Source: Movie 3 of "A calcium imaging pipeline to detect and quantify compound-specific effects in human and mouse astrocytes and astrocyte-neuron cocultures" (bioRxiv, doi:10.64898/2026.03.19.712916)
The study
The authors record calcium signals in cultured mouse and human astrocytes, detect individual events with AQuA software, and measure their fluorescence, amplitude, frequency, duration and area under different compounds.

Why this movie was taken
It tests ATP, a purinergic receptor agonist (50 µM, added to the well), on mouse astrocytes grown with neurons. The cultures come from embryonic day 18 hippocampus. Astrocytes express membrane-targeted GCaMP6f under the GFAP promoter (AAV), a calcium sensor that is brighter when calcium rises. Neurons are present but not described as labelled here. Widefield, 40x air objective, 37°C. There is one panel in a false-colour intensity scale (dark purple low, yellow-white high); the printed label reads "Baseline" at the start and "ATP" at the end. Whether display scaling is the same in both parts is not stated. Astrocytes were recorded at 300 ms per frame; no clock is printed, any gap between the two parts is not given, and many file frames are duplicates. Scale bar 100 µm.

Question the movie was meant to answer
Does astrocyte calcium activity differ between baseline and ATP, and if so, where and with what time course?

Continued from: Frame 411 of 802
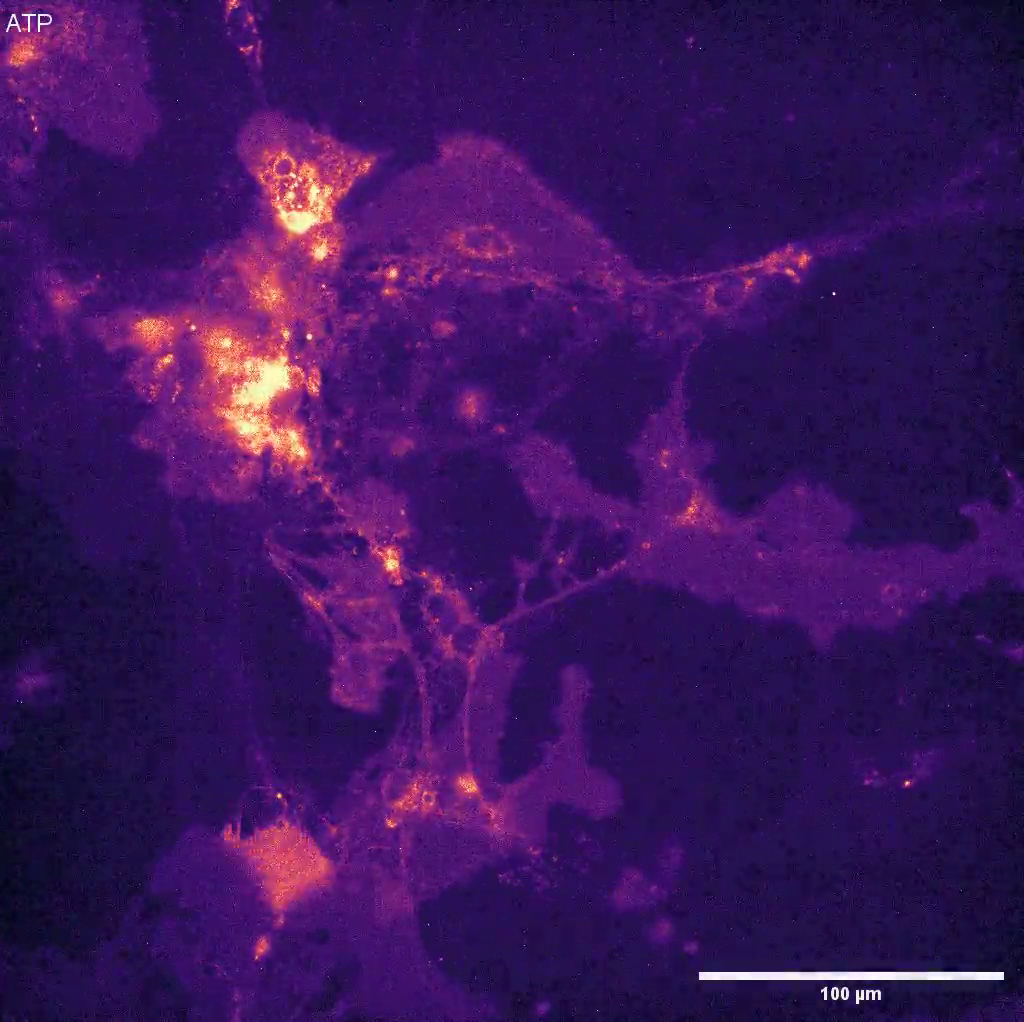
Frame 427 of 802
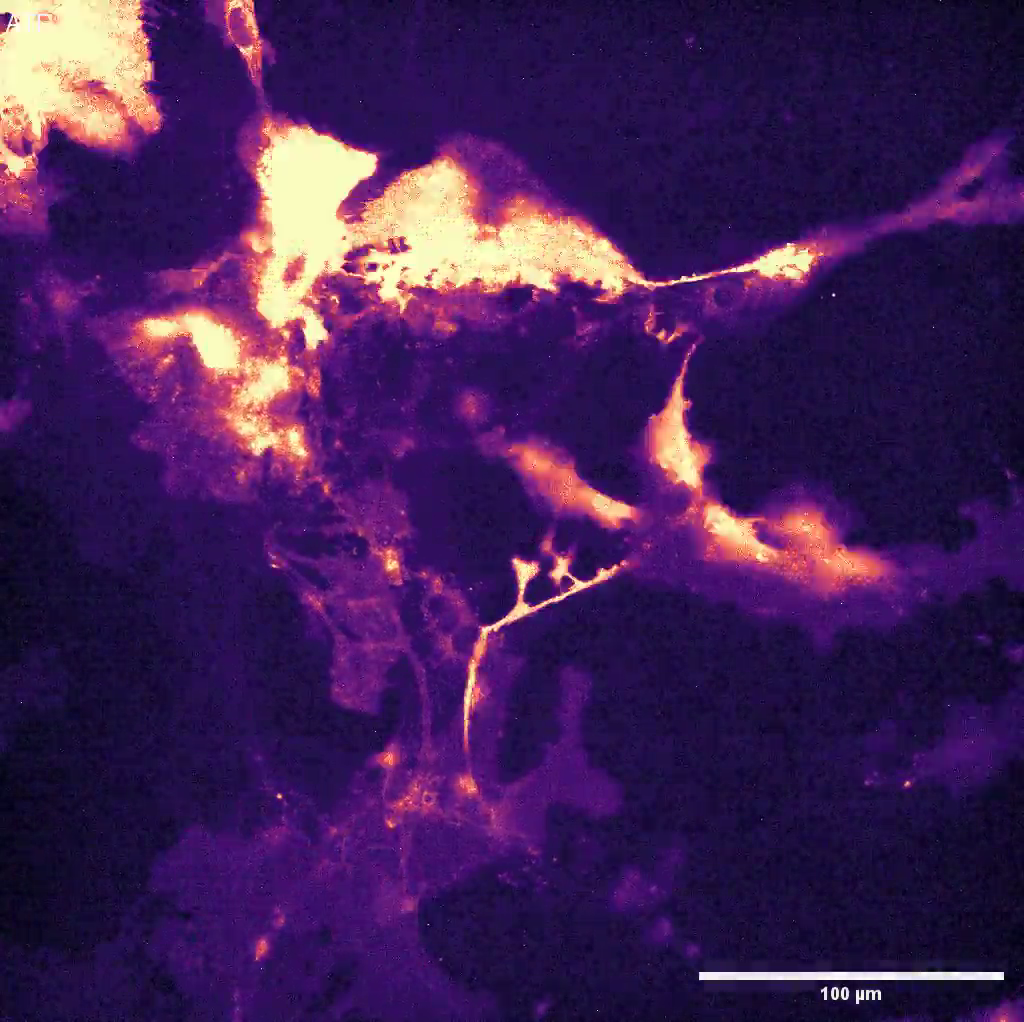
The astrocytes now mount the large, multicellular calcium response expected of ATP, and it starts abruptly. First the lower-sheet wave spreads sideways to nearly 80 µm, splits into two patches and fades, completing its usual baseline course. Next, a branchlet on the process joining the right-hand cell to the lower sheet brightens and calcium runs down that process. A spontaneous wave took the same route at a similar pace before ATP, so this event may be coincidental rather than the first sign of the drug.

The unmistakable response comes within the next two file frames: the upper-left cell, vacuolated cell, most of the upper sheet and the bright cluster's upper extension reach near-saturation, and the right-hand cell rises in separate segments. Such near-simultaneous onset in separated cells fits ATP reaching many P2Y receptors, perhaps with P2X entry, better than one wave passing cell to cell. The upper sheet's outer margin is still dim, suggesting an advancing front.

The lower sheet and central lamella also stay dim, which argues against a display change. ATP may arrive there later, or part of the lower sheet may be refractory after its wave.

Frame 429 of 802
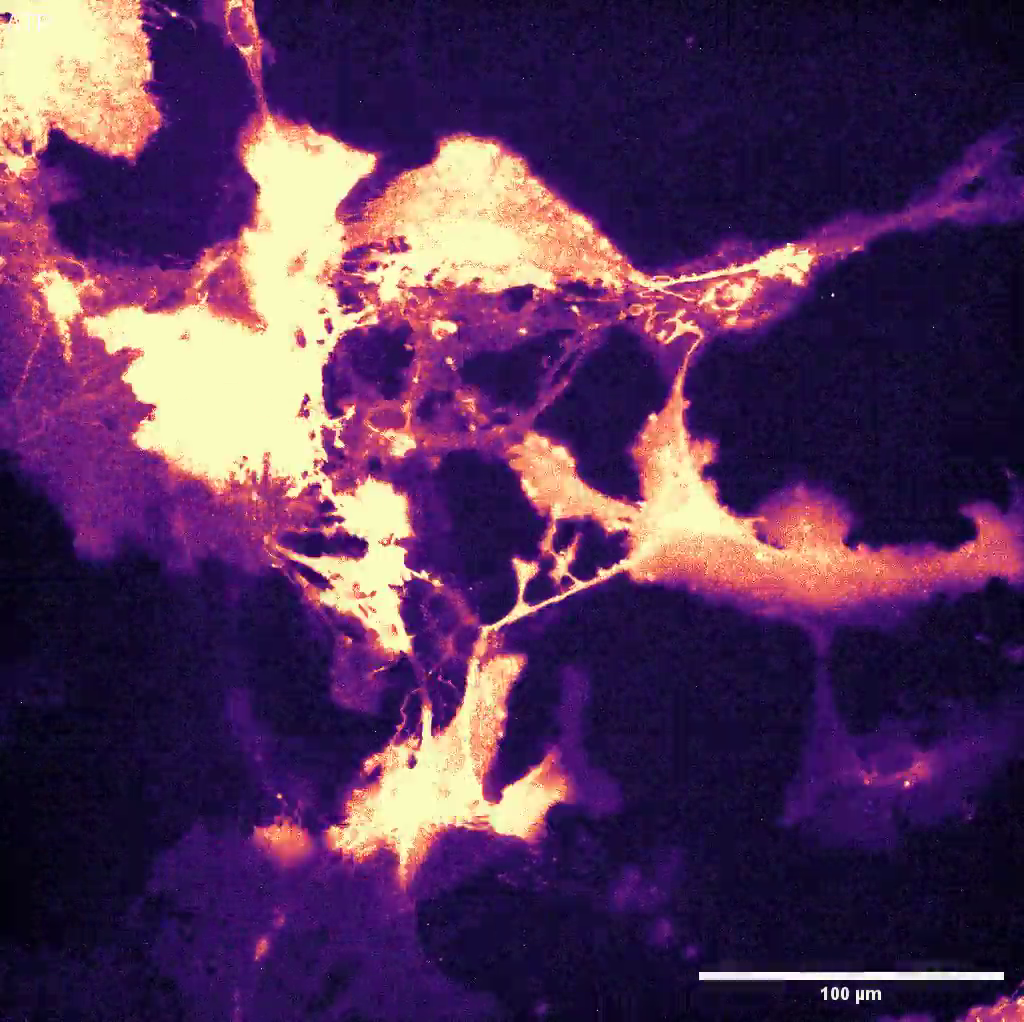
The ATP response now recruits most of the astrocyte network, including compartments that lagged. Within two file frames, the bright cluster fills to near-saturation, the central lamella and upper part of the lower sheet light up, and calcium reaches the upper sheet's outer margin. The right-hand cell's separate segments merge into a rise extending down its long arm, consistent with IP3-receptor release starting at several sites and joining. Its process could have carried calcium into the lower sheet, but simultaneous rises elsewhere favour ATP acting directly on many cells, with coupling perhaps adding to it.

The bright cluster is therefore an ATP responder. Faint, fibrous membrane left of the cluster also emerges, showing more weakly labelled astrocytes, although widefield glare may contribute.

Sharp limits remain. The part of the lower sheet that carried the recent wave is still dim apart from one small patch, so it may be refractory. However, the lower tab of the central lamella is equally dim although it carried no such wave, so late arrival of a front, or less responsive membrane, could explain both. Saturation hides the true peaks.

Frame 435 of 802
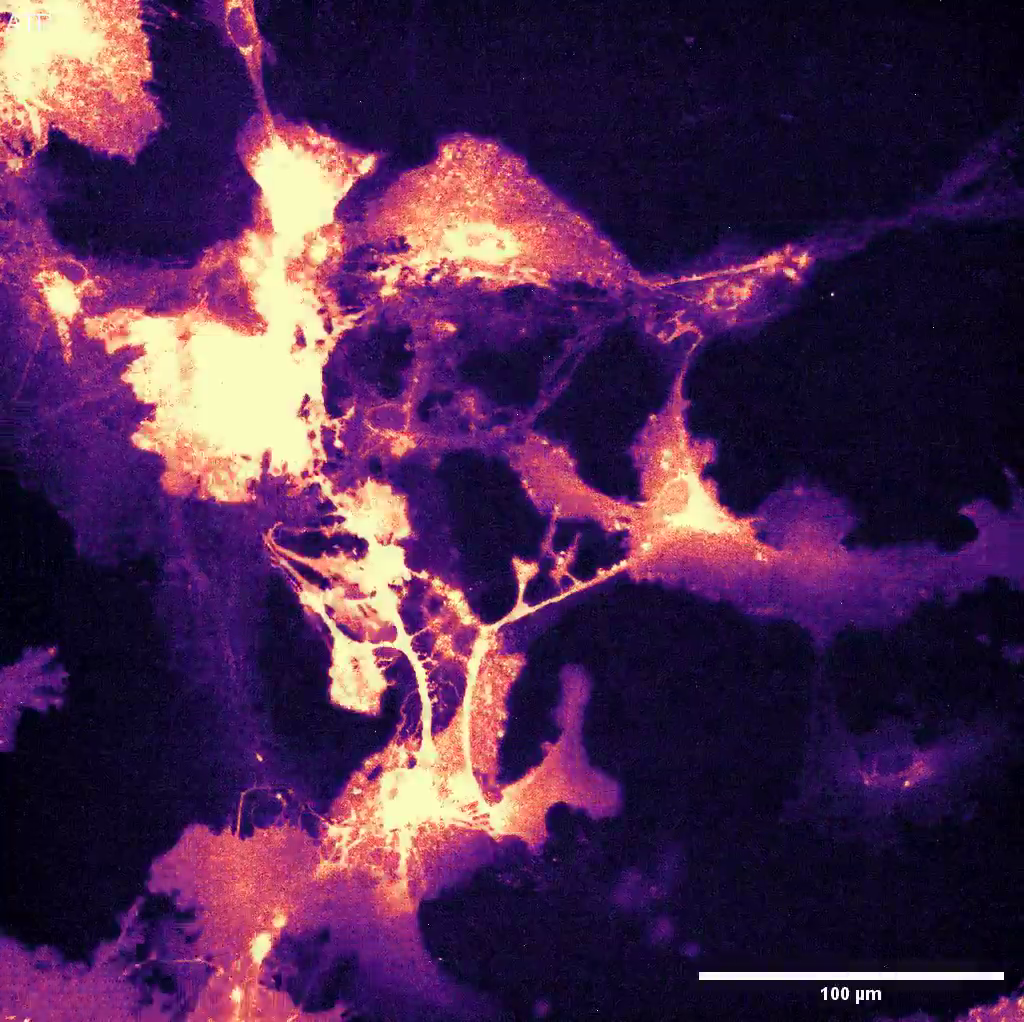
The ATP response completes its spread and then begins to decay, with rise much faster than recovery. Within two file frames, calcium fills the rest of the lower sheet, the lower tab of the central lamella and the process joining them, while cells at the far left and lower margins also light up. The sharp limits I noted were therefore advancing fronts, not borders with unresponsive cells. That process was already lit at its lower end, so calcium probably travelled along it, although both ends were active.

Thin lamellae lead the decline whether they rose early or late. The right-hand cell's long arm and the outer part and side lobe of the lower sheet dim strongly, and the upper sheet and upper-left cell fade at their margins, while regions around their centres stay bright. Pumps probably clear calcium fastest in thin lamellae with a high surface-to-volume ratio, whereas central regions have more endoplasmic reticulum. Greater thickness and sensor load could also prolong apparent brightness there, and saturation in the bright cluster may hide a fall.

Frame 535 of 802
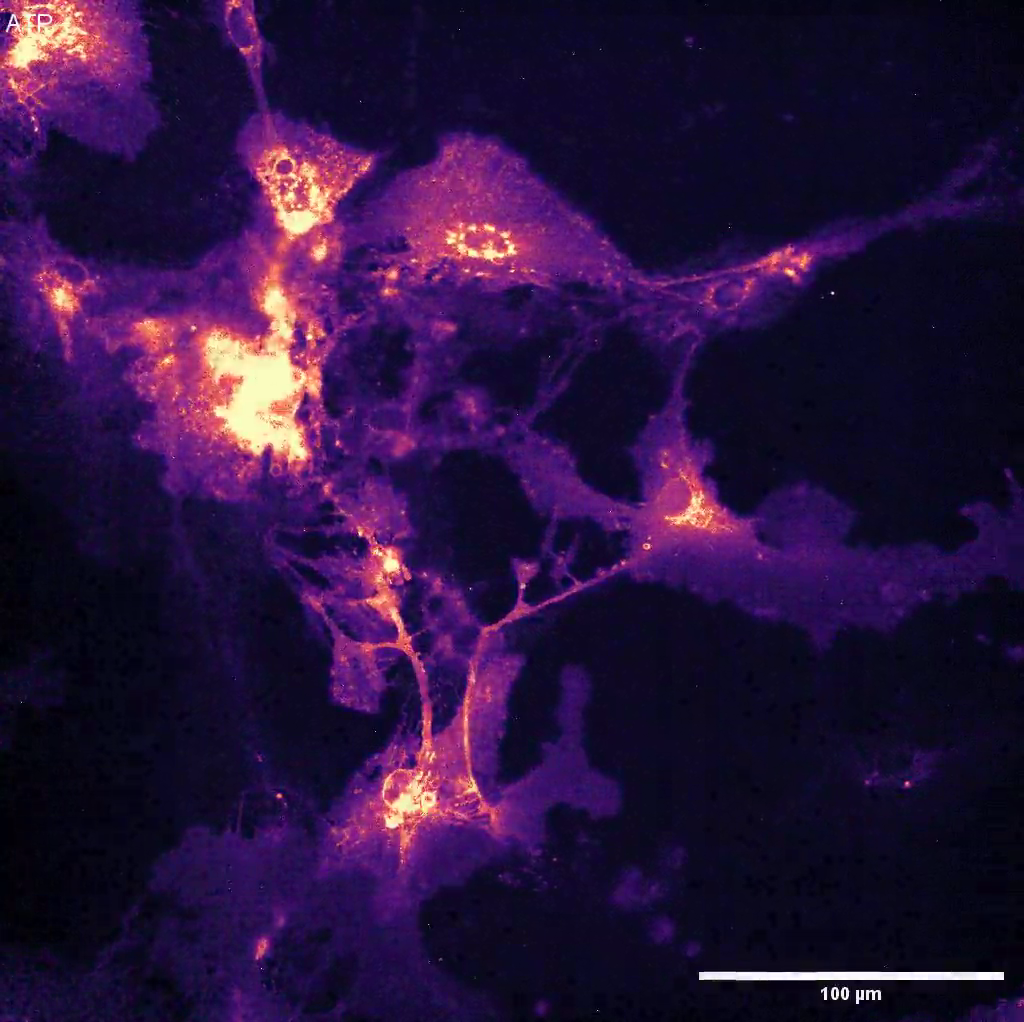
The astrocytes recover from the ATP transient, but several compartments begin to oscillate rather than simply settling. Calcium falls steeply and then slowly in the outer lower sheet, its side lobe and the tab of the central lamella, while the far-left cell fades almost to background. This fits pumps and exchangers outpacing release once stores are partly depleted or P2Y and IP3 receptors desensitise. No second network-wide rise appears.

On this falling signal, the vacuolated cell pulses in quick succession soon after the peak, about every four file frames, and then calms. The process joining the central group to the lower sheet dims from its lower end, refills at least three times and once nearly saturates again. The lower sheet's perinuclear region and the bright cluster's upper extension also rise and fall, roughly every 12-20 file frames. Such cycling fits IP3-receptor release alternating with inactivation and store refilling, and it was not seen at baseline, when these sites fired singly.

Puncta and rings reappear around nuclei and vacuoles as saturation lifts. They resemble baseline structures loaded with sensor, but pulsing in the lower sheet shows that some central brightness is still calcium. The bright cluster shrinks toward its core.

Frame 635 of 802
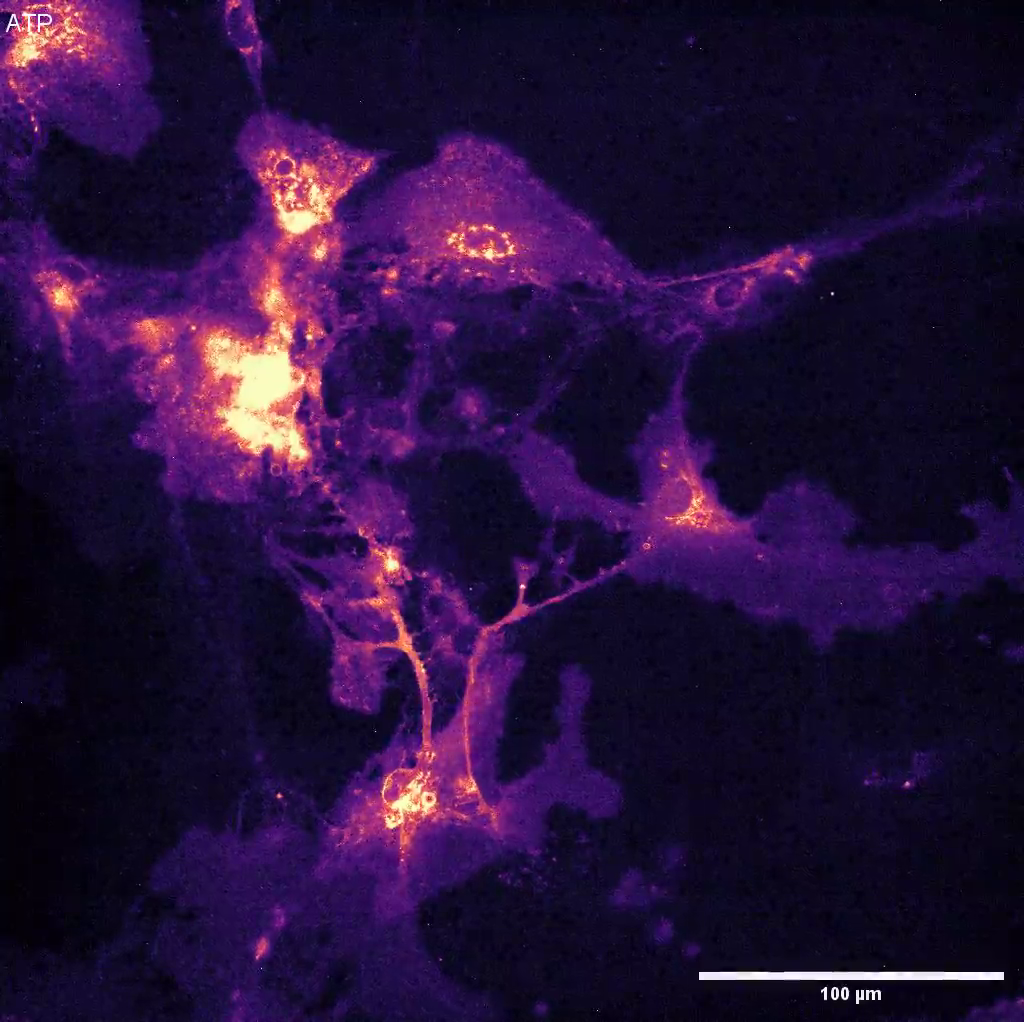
The astrocytes are in the slow tail of the ATP response, and a few compartments keep oscillating within a network that is otherwise settling. Lamellae of the central group, right-hand cell and upper sheet lose only a little more GCaMP6f signal, consistent with pumps balancing a small remaining calcium leak or entry, although sensor bleaching could add to so gradual a decline.

The process joining the central group to the lower sheet rises and falls about six times along its lower stretch. Its upper stretch often peaks at other moments, so separate sites within one process can fire on their own. The bright cluster's upper extension flickers about seven times, and the lower sheet's perinuclear region pulses more weakly, without a shared beat between these two. That independence favours local release cycles over a common neuronal or chemical drive. Residual ATP holding IP3 moderately high could sustain them.

The process to the right-hand cell dims along its stretch near the lower sheet with a few small rises, so part of its signal was lingering calcium. The large flares that swept sheets at baseline are not seen; partly emptied stores, desensitised P2Y receptors or inactivated IP3 receptors could explain this, as could altered neuronal input.

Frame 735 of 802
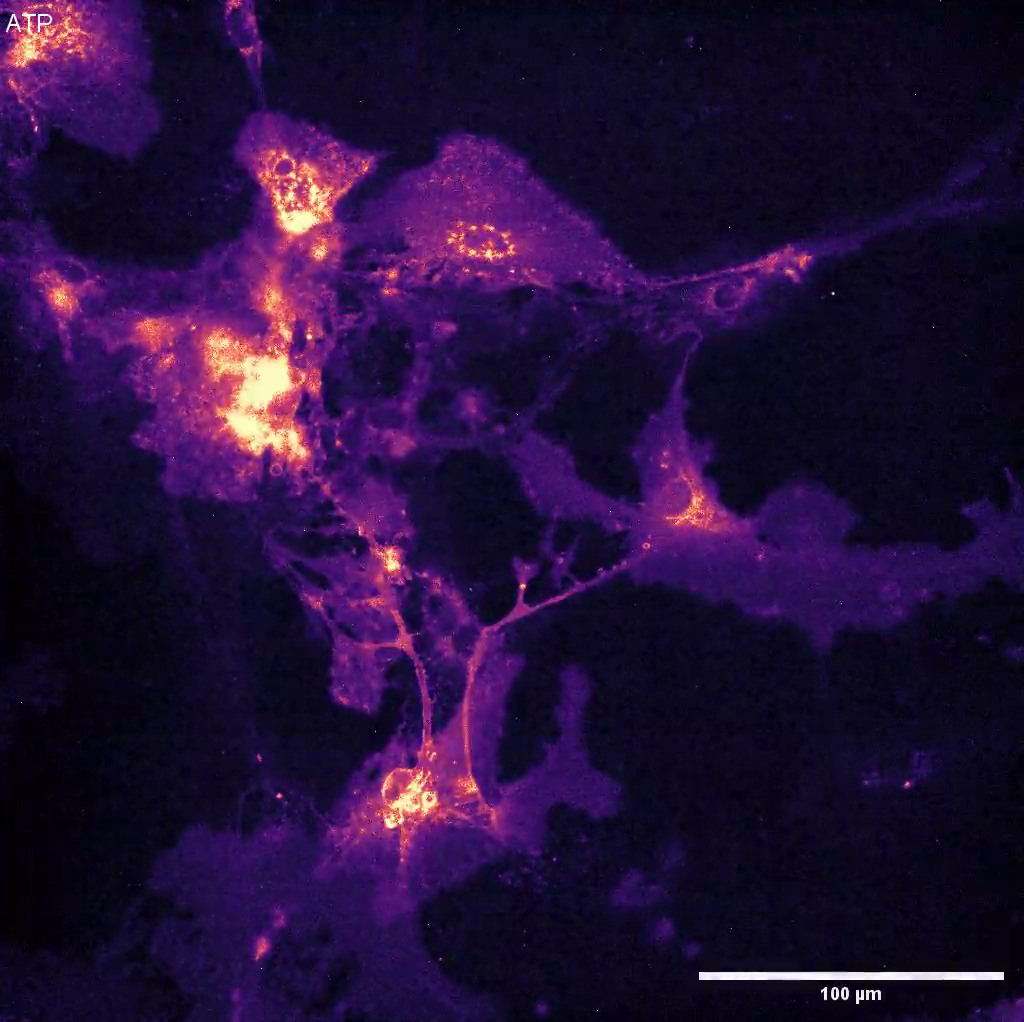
A few astrocyte compartments go on oscillating while the flat sheets stay quiet. The process joining the central group to the lower sheet rises and falls about six times along its lower stretch. Its strongest pulse comes early and covers the whole process. In the last one, calcium rises first near the branch point of the central group and then, about four file frames later, in the stretch near the lower sheet, before falling along the whole process. The signal therefore runs toward the lower sheet, as its strong baseline wave did.

The lower sheet's perinuclear region pulses about seven times and the bright cluster's upper extension about nine, each at its own moments. Such cycling fits IP3 receptors recovering from inactivation while the endoplasmic reticulum refills, perhaps helped by store-operated entry. Residual ATP could hold IP3 in the range that permits it; neuronal input is less likely to give separate beats to neighbouring compartments.

The adjoining tab and outer lower sheet do not flare, so the pulses remain confined. Elsewhere, lamellae change little and the right-hand cell's centre declines smoothly. The quiet after ATP is therefore not uniform, and any store depletion or receptor desensitisation has not silenced these sites.

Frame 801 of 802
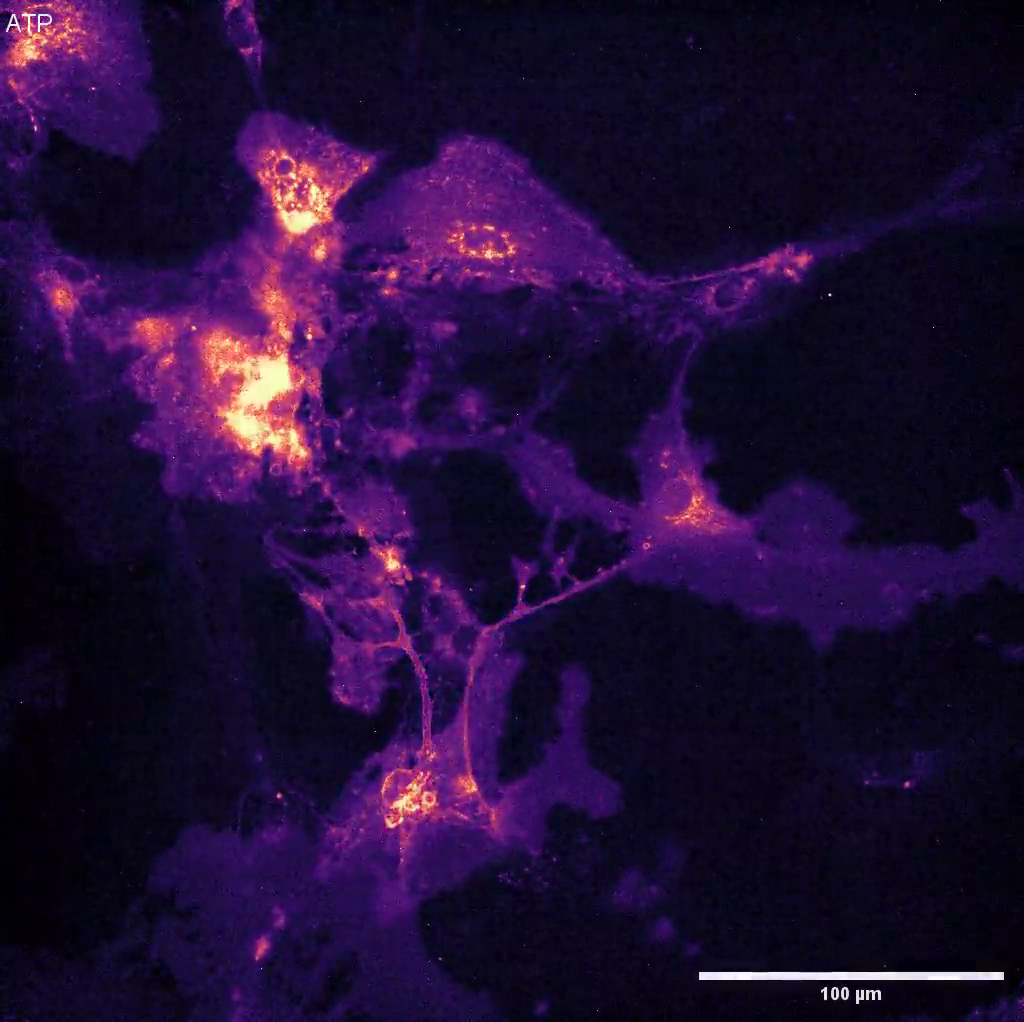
The astrocyte process joining the central group to the lower sheet keeps cycling, and the lower sheet's perinuclear region now pulses nearly in step with it. The process's lower stretch peaks about every 11 file frames. Each rise tends to reach the upper stretch about two file frames earlier, so small waves run down from the central group. The perinuclear region's swings have grown larger and mostly fall close to those of the process, which suggests that calcium or IP3 is now crossing the junction that blocked the baseline wave, although a shared drive is possible. The adjoining tab and the outer lower sheet stay quiet.

Elsewhere, lamellae drift only slightly lower, the bright cluster's upper extension flickers weakly, and perinuclear rings persist. The scattered flares in sheets seen at baseline have not visibly returned.

Overall, ATP was followed by one delayed, near-synchronous network transient that rose fast and decayed in two phases. It replaced local, irregular events with mostly quiet sheets and a few rapidly oscillating compartments. Because isolated single waves occurred at baseline but such trains did not, the oscillation probably belongs to the response. Without a vehicle control or stated addition time, its cause and true latency are unproven here.

